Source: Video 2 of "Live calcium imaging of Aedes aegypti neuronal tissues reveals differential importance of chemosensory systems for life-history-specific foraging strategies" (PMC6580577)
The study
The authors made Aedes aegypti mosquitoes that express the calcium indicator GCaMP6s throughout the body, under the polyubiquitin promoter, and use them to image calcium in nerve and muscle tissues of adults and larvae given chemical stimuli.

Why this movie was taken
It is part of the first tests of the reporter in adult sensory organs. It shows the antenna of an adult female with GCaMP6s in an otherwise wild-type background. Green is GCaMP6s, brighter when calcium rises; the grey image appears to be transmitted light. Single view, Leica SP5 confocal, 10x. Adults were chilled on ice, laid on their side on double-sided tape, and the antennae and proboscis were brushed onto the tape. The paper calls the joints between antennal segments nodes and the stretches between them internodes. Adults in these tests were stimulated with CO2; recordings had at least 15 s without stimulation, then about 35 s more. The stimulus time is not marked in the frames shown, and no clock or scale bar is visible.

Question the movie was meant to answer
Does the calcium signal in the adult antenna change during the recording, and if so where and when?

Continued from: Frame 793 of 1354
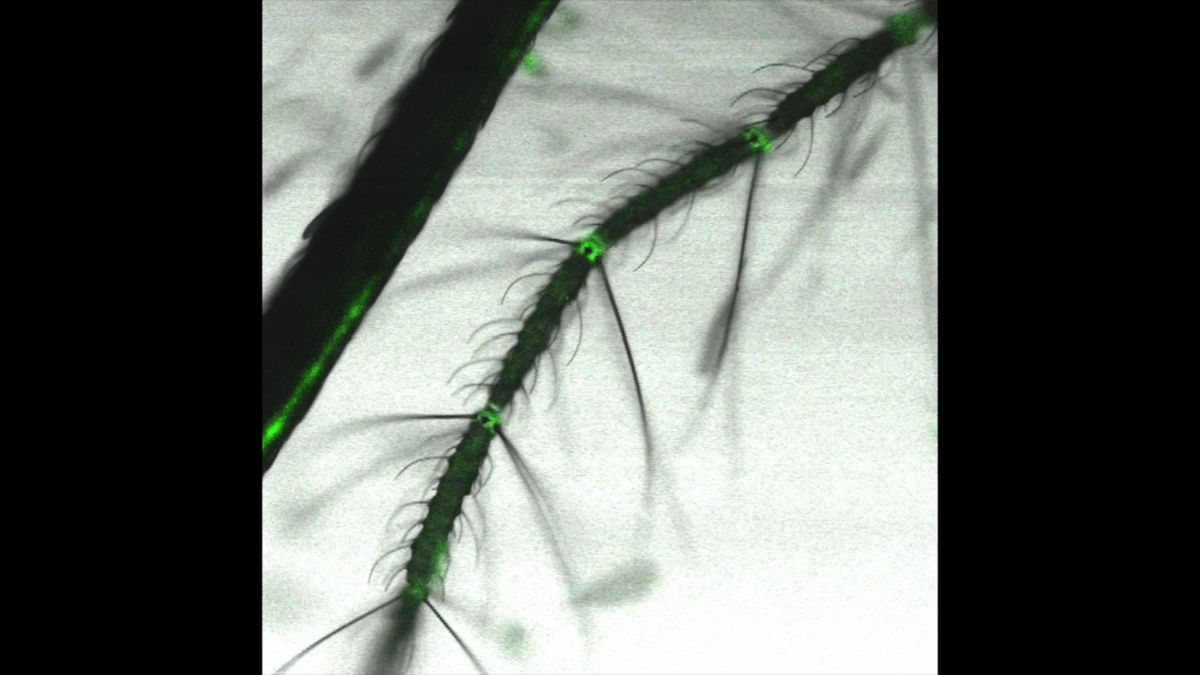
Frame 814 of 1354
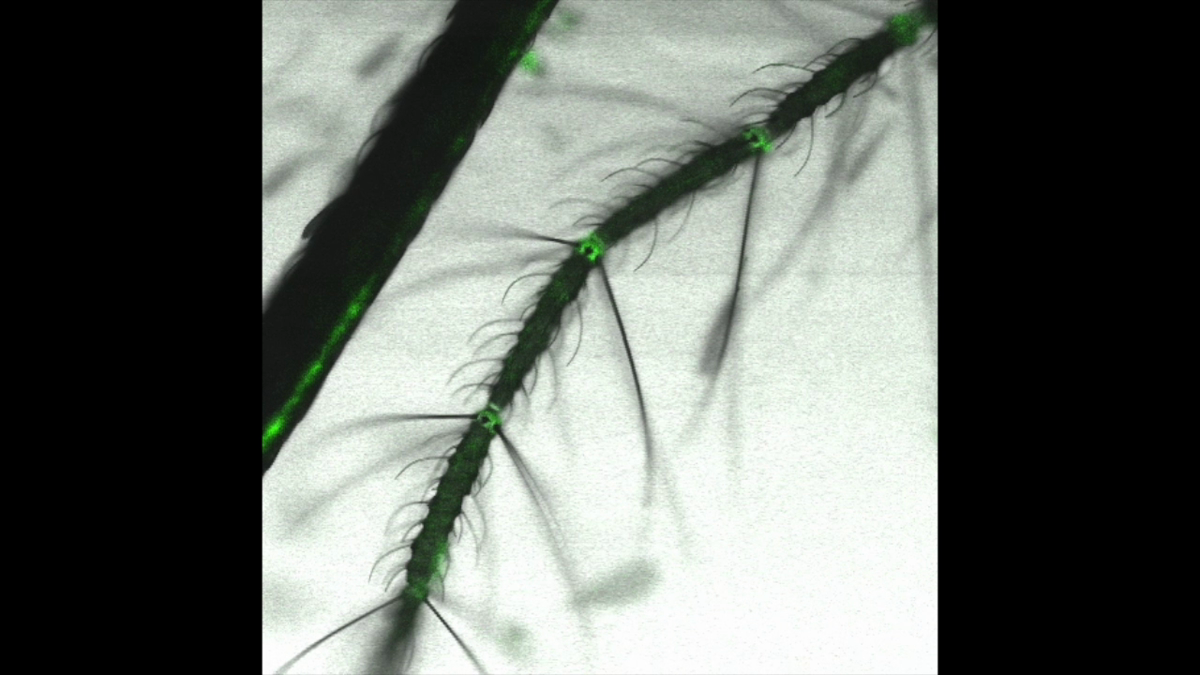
The middle node now joins the decline, as its cells probably begin to clear calcium. GCaMP6s there falls by about an eighth within one scan, after holding its level for several seconds. The node past the bright internode patch loses about a tenth more and the node on the head side of the middle node a little, while the internodes and the bright patch change by only a few per cent. No joint brightens clearly and nothing travels along the antenna, which stays still.

The proboscis keeps its shifted position, and its streak remains beaded without a surge, so no new calcium event followed that movement.

On an even time scale this is roughly 0.85 seconds, near 30 seconds. The joints are falling at different times and rates, as separate groups of cells ending their activity would, although slight dimming across the field after the recent disturbance may exaggerate the loss. If CO2 is present, these cells are not responding with a fresh rise.

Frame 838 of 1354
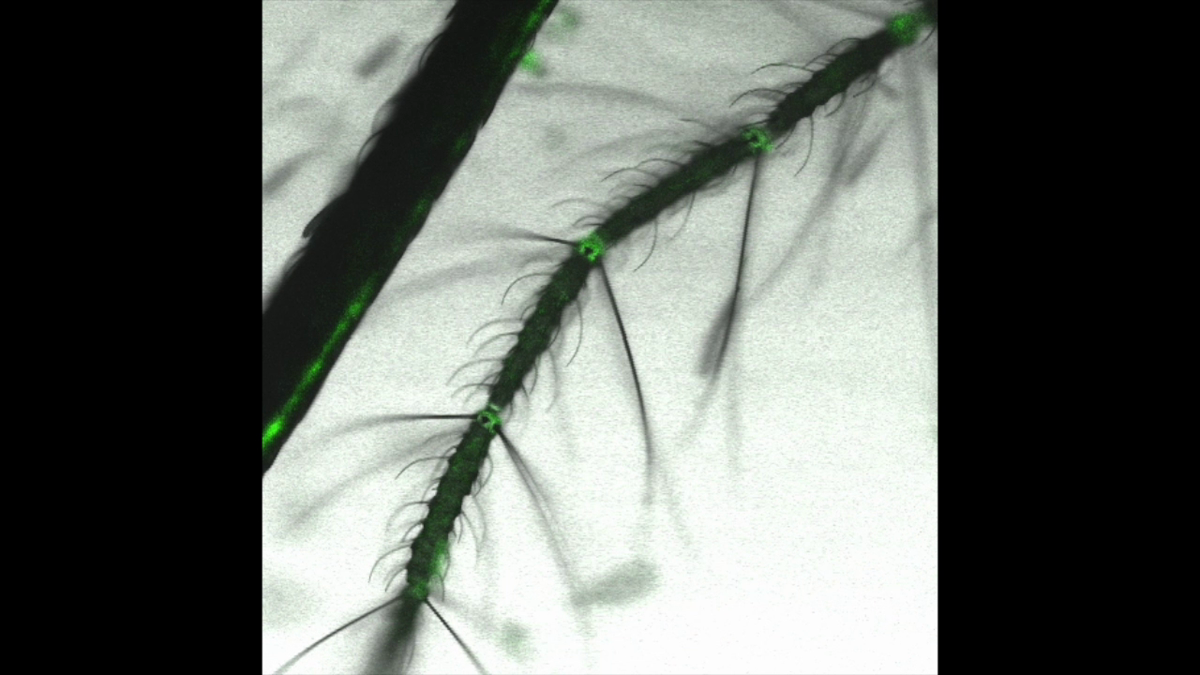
The antennal cells at the raised joints continue to lose calcium, and none starts a clear new rise. GCaMP6s falls by about 15 per cent at the node on the head side of the middle node, by about a tenth at the middle node, and by less at the two nodes nearer the tip. The internodes lose only a few per cent. The loss thus exceeds bleaching or a general dimming and is concentrated where calcium had risen, which fits cells pumping it back out as their activity ends.

The antenna and its bristles hold still, and the proboscis keeps its shifted position with its streak almost unchanged, so no visible contraction or surge accompanies the decline.

On an even time scale this adds one scan, about 0.9 seconds, near 31 seconds. If CO2 is present by now, strong new firing in these cells is unlikely, though weak activity in a few neurons under dark cuticle could still be missed.

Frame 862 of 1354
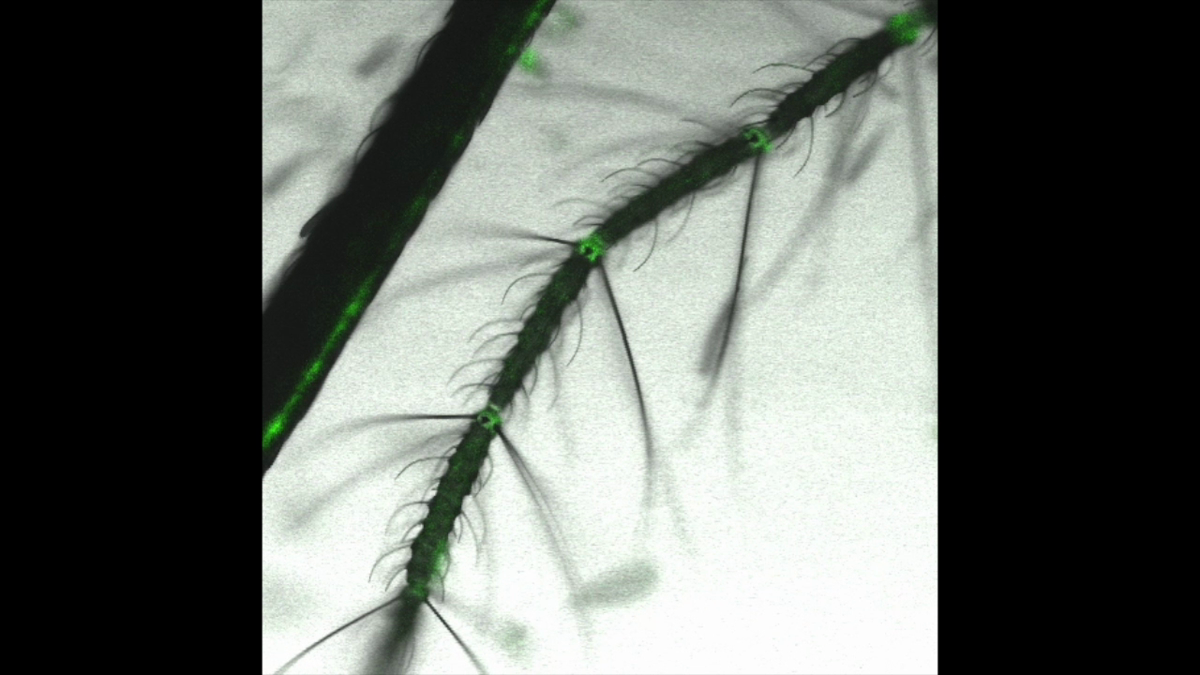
Cells at the node nearest the head, at the edge of the view, start a new calcium rise while the other joints settle. GCaMP6s there gains about a fifth within one scan, in two patches on opposite sides of the node. The node past the bright internode patch and the band at the joint before it lose about a tenth, and the middle node and its head-side neighbour pause in their decline. The internodes stay level. The rise is local and opposite to the change at other nodes, so it is not a change in illumination.

The proboscis moves back away from the antenna in the same scan, nearly to its earlier position, with its streak no brighter. Muscle tone could return the appendage, or it could settle passively. The antenna itself does not move, so the new node signal is not simply carried by that movement.

On an even time scale this adds about 0.9 seconds, near 32 seconds. The new rise could be a late response to CO2 or another spontaneous event like those before it.

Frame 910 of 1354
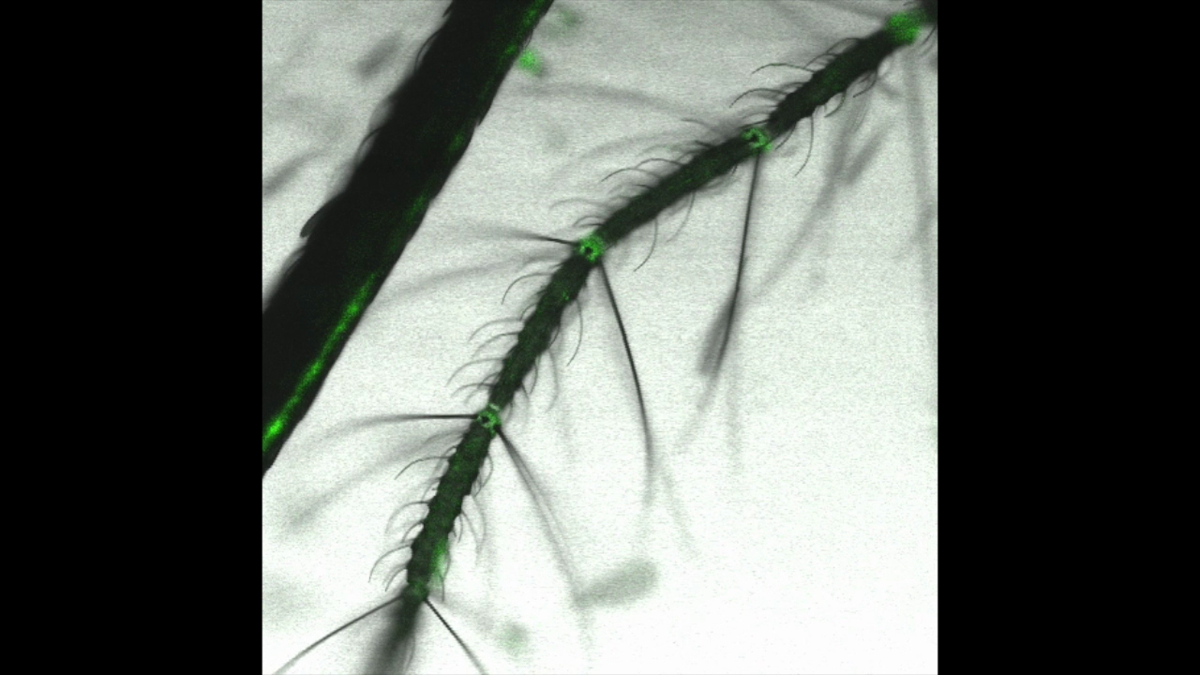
The cells at the node nearest the head reach their calcium peak and begin to ease, while the joints nearer the tip keep clearing. GCaMP6s at that node climbs to about 1.4 times its starting level and then slips slightly. The node past the bright internode patch loses a further eighth and the middle node a little, while the middle node's head-side neighbour is steady. The internodes do not change. A tiny bright point in the internode tipward of the middle node stands out more sharply at the end; it is faint in earlier scans too, so it could be a small labelled cell or hair base, and one active neuron is only one possibility.

The proboscis stays in place and its streak holds its brightness and shape, so there is no sign of renewed muscle contraction or a calcium surge.

On an even time scale this adds nearly 2 seconds, reaching about 34 seconds. If CO2 is present, the fresh response is confined to one node and is small.

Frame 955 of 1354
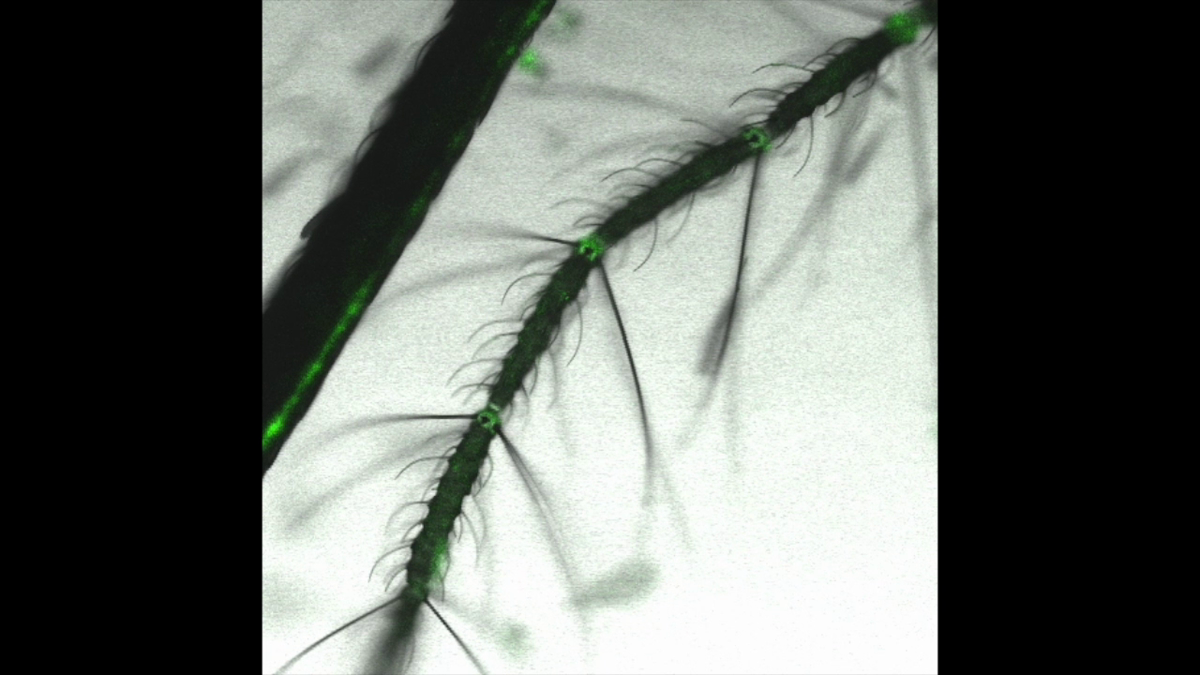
The antennal cells near the middle and tip return to about their starting calcium level. GCaMP6s at the node on the head side of the middle node and at the node past the bright internode patch has now fallen back to where it began, and the middle node is only slightly above. The node nearest the head eases slowly from its recent rise. No joint brightens, and the internodes stay level, so the long period of raised calcium at these joints is ending. The tiny point in the internode beside the middle node is still there, neither growing nor spreading, which fits a small labelled cell or the base of a hair better than a neuron starting to fire.

The proboscis holds still within the limits of the view, with its streak beaded and no surge.

On an even time scale this adds about 1.7 seconds, reaching roughly 35 seconds. The fall over several seconds without movement of the antenna fits calcium clearing after sustained activity. If CO2 is still present, these joints are not held active by it.

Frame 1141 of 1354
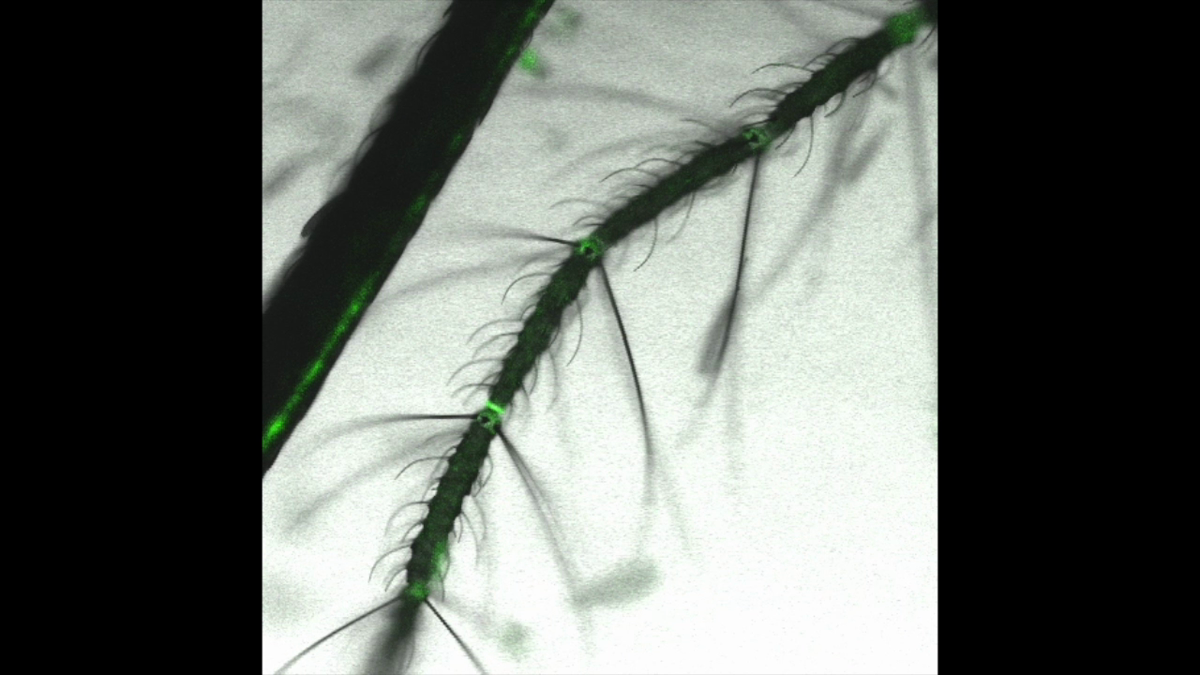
Cells at two antennal joints raise their calcium a second time, in the same order as before. At the node between the middle node and the bright internode patch, GCaMP6s strengthens in the narrow band crossing the joint, the same band that rose early in the recording. It doubles over about 2 seconds, from 36 to 38 seconds on an even time scale, and stays bright. The next node, past the patch, climbs from about 39 to 41 seconds to nearly twice its starting level. The socket ring beside the band does not join in, the internodes stay dim, and the middle node, its head-side neighbour and the node nearest the head fade.

The lag of about 3 seconds is far too slow for nerve conduction; slow signalling through epidermal or support cells, or independent responses, fit better. Intercellular calcium waves do cross insect epithelium in fly wing discs [PMC5317010], but the dim internodes here show no wave between the joints. The antenna does not shift, so tilt is an unlikely cause. CO2 involvement remains unproven, since the same joints rose before it could be given.

The tiny internode point becomes faint. The proboscis streak stays steady.

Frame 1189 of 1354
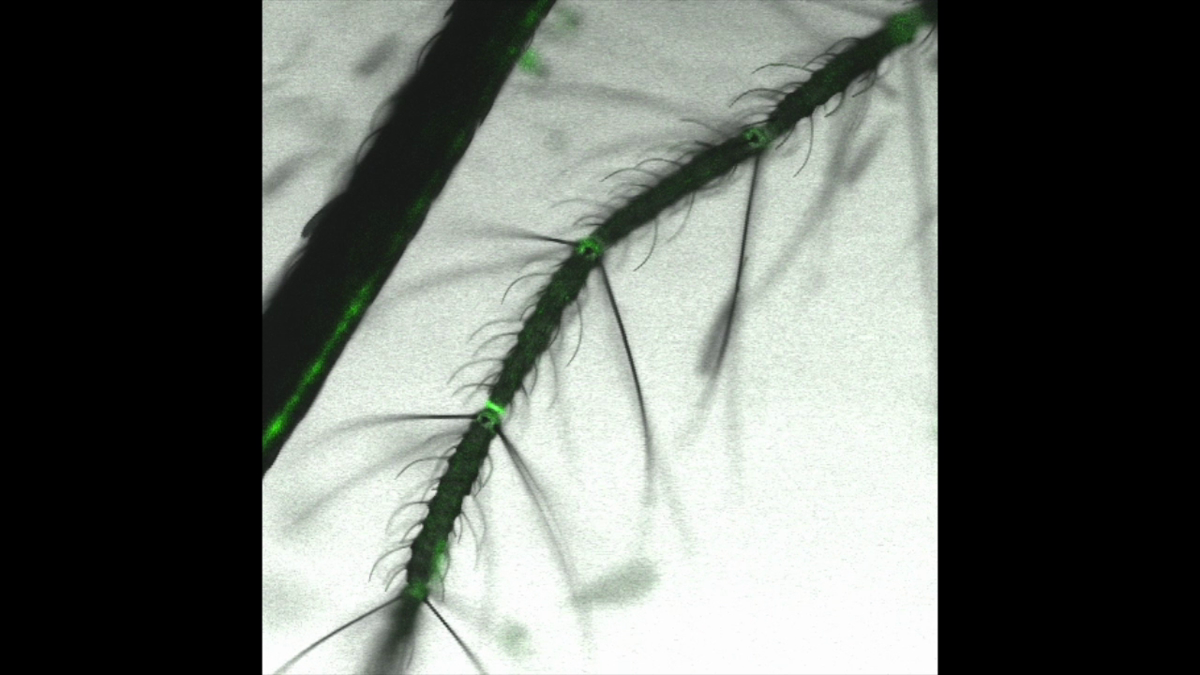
The cells at the antennal joint that brightened last time hold that raised state, and no new joint joins in. GCaMP6s in the narrow band across this node stays at the same strength throughout, neither widening nor spreading into the internodes. The next node, past the bright internode patch, has passed its peak and loses about a sixth of its signal. It is the last node in view, so a signal passing farther toward the tip would not be seen.

On an even time scale this adds about 1.8 seconds, near 44 seconds, so the band has lasted some 6 seconds. A single brief burst should have begun to fade by now in most GCaMP6s preparations. Sustained calcium entry in epidermal or support cells, or continued firing, could maintain it. A tilt exposing labelled tissue at the joint is less likely, because neither the bristles nor the socket ring beside the band changes.

The other nodes drift slightly lower, and the proboscis streak shows no contraction or surge.

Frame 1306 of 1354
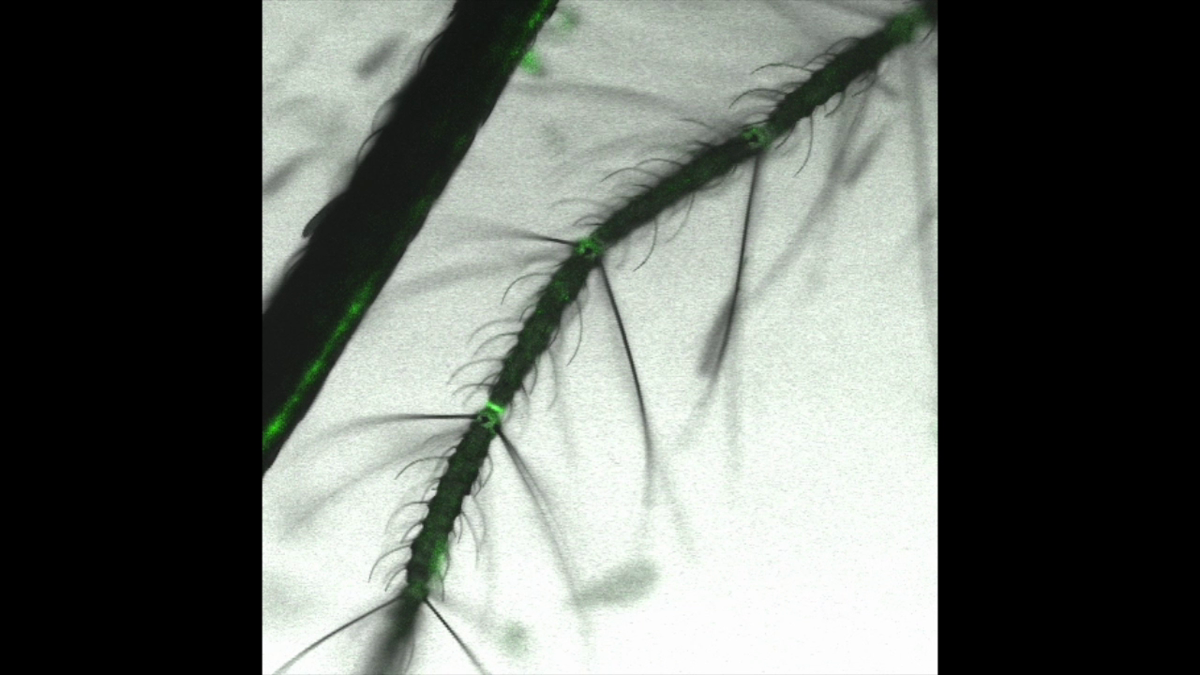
The cells at the brightened antennal joint keep most of their raised calcium, but it is now slowly easing. GCaMP6s in the narrow band crossing this node loses about an eighth over the interval and remains well above its starting strength. The next node, past the bright internode patch, returns almost to where it began, so its second rise lasted only a few seconds. The remaining nodes, and to a lesser degree the internodes, drift below their starting level, a shared slow loss that bleaching or a small focus change could cause.

On an even time scale this adds about 4 seconds, near 48 seconds, so the band has lasted roughly 10. Slow signalling in epidermal or support cells, or continued firing, would fit better than one burst from a neuron. The antenna stays still.

The proboscis shifts toward the antenna again near 47 seconds and stays there, by about as much as its earlier shift, while its streak fades slightly with no surge. A small contraction at its base or passive settling could do this, and again movement alone does not make the tissue flare.

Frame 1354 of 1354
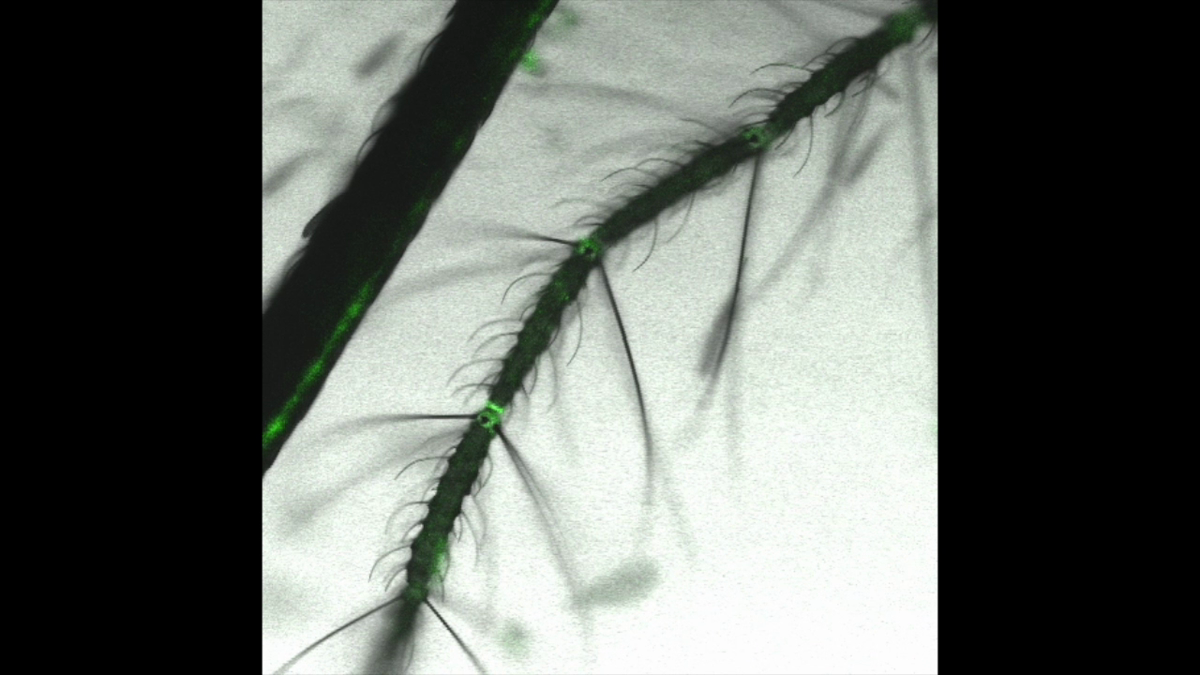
The cells at the brightened antennal joint stay active-looking to the end of the recording, but their signal is now shared differently within the joint. GCaMP6s in the narrow band across the node is only slightly weaker, while the adjacent socket ring gains nearly a fifth in the last scans. Calcium could be easing in some cells and rising in their neighbours; the joint does not visibly bend, but so late a change cannot be shown to last. The other nodes, the dim internodes and the proboscis streak show only flicker.

Across the whole recording, the antennal changes are local, confined to the nodes and slow. Each node in view rose at least once, by between 1.4 and about 3 times, the largest at the node past the bright internode patch between about 10 and 18 seconds on an even time scale, and some joints rose twice. That fits sustained signalling in socket, support or epidermal cells, or repeated neuronal firing, better than one neuronal burst. Because the first rises came before CO2 could have been given and the stimulus is unmarked, CO2 cannot be assigned as the cause.

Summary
The mosquito antenna is a chain of segments carrying sensory hairs, with large bristles set in sockets at the nodes. Neurons, support cells and epidermis could all carry GCaMP6s here; the flagellum of insect antennae has no muscles [PMC5487433]. Times assume the frames evenly span about 50 s. The specimen was sampled only about every 0.85 s.

Calcium signals rise and fall at the nodes, each on its own schedule, while the internodes stay nearly level. The node on the head side of the middle node rose by about 2 s, the middle node by 6 s, and a band across the next joint by 7 s. The node past the bright internode patch climbed slowly from about 10 to 18 s, to three times its starting level. The middle node and its head-side neighbour stepped up together at 16 to 18 s. These nodes cleared between about 24 and 36 s. The node nearest the head rose at 32 s. The joint band rose again at 36 to 38 s and lasted to the end, and the node past the patch rose briefly again at 39 to 41 s.

The presumed proboscis tissue, probably muscle, flared in one scan near 13.6 s and had mostly faded by the next.

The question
Yes, the signal changes, at the nodes: every node in view rises at least once, by 1.4 to about 3 times. The antenna hardly moves and the internodes change little, so calcium is the best explanation, although slow bleaching or focus loss lowers everything late. Several rises come before 15 s, when CO2 could first be given, so they are probably spontaneous or caused by handling. The joint step at 16 to 18 s falls where a CO2 response might begin, but one of the two nodes had given a rise of similar size without it. The stimulus is unmarked, so the movie cannot show a CO2 response.

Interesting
First, the same cells seem to signal repeatedly. One sector of the head-side node's socket ring rose about 2.5-fold at 2 s and again at 17 s, and the joint band rose twice. These may be support or epidermal cells, or bristle neurons, with their own slow rhythm. I am confident of the pattern, not the cell type. Cell-specific GCaMP6s, then blocking neuronal firing with tetrodotoxin, would separate them.

Second, rises twice ran from head to tip: across four nodes in the first 18 s, and across the last two at 36 to 41 s. A slow chemical signal along the epidermis or in hemolymph is possible, but no wave crosses the internodes, and the two nodes that stepped up together break the order. My confidence is low. Longer unstimulated recordings would show whether the order recurs.

Third, the proboscis flare looks like a muscle twitch with calcium release. Larger shifts of the appendage near 29 and 47 s brought no flare, so movement alone is unlikely. Faster imaging with a calcium-insensitive red reporter would test it.

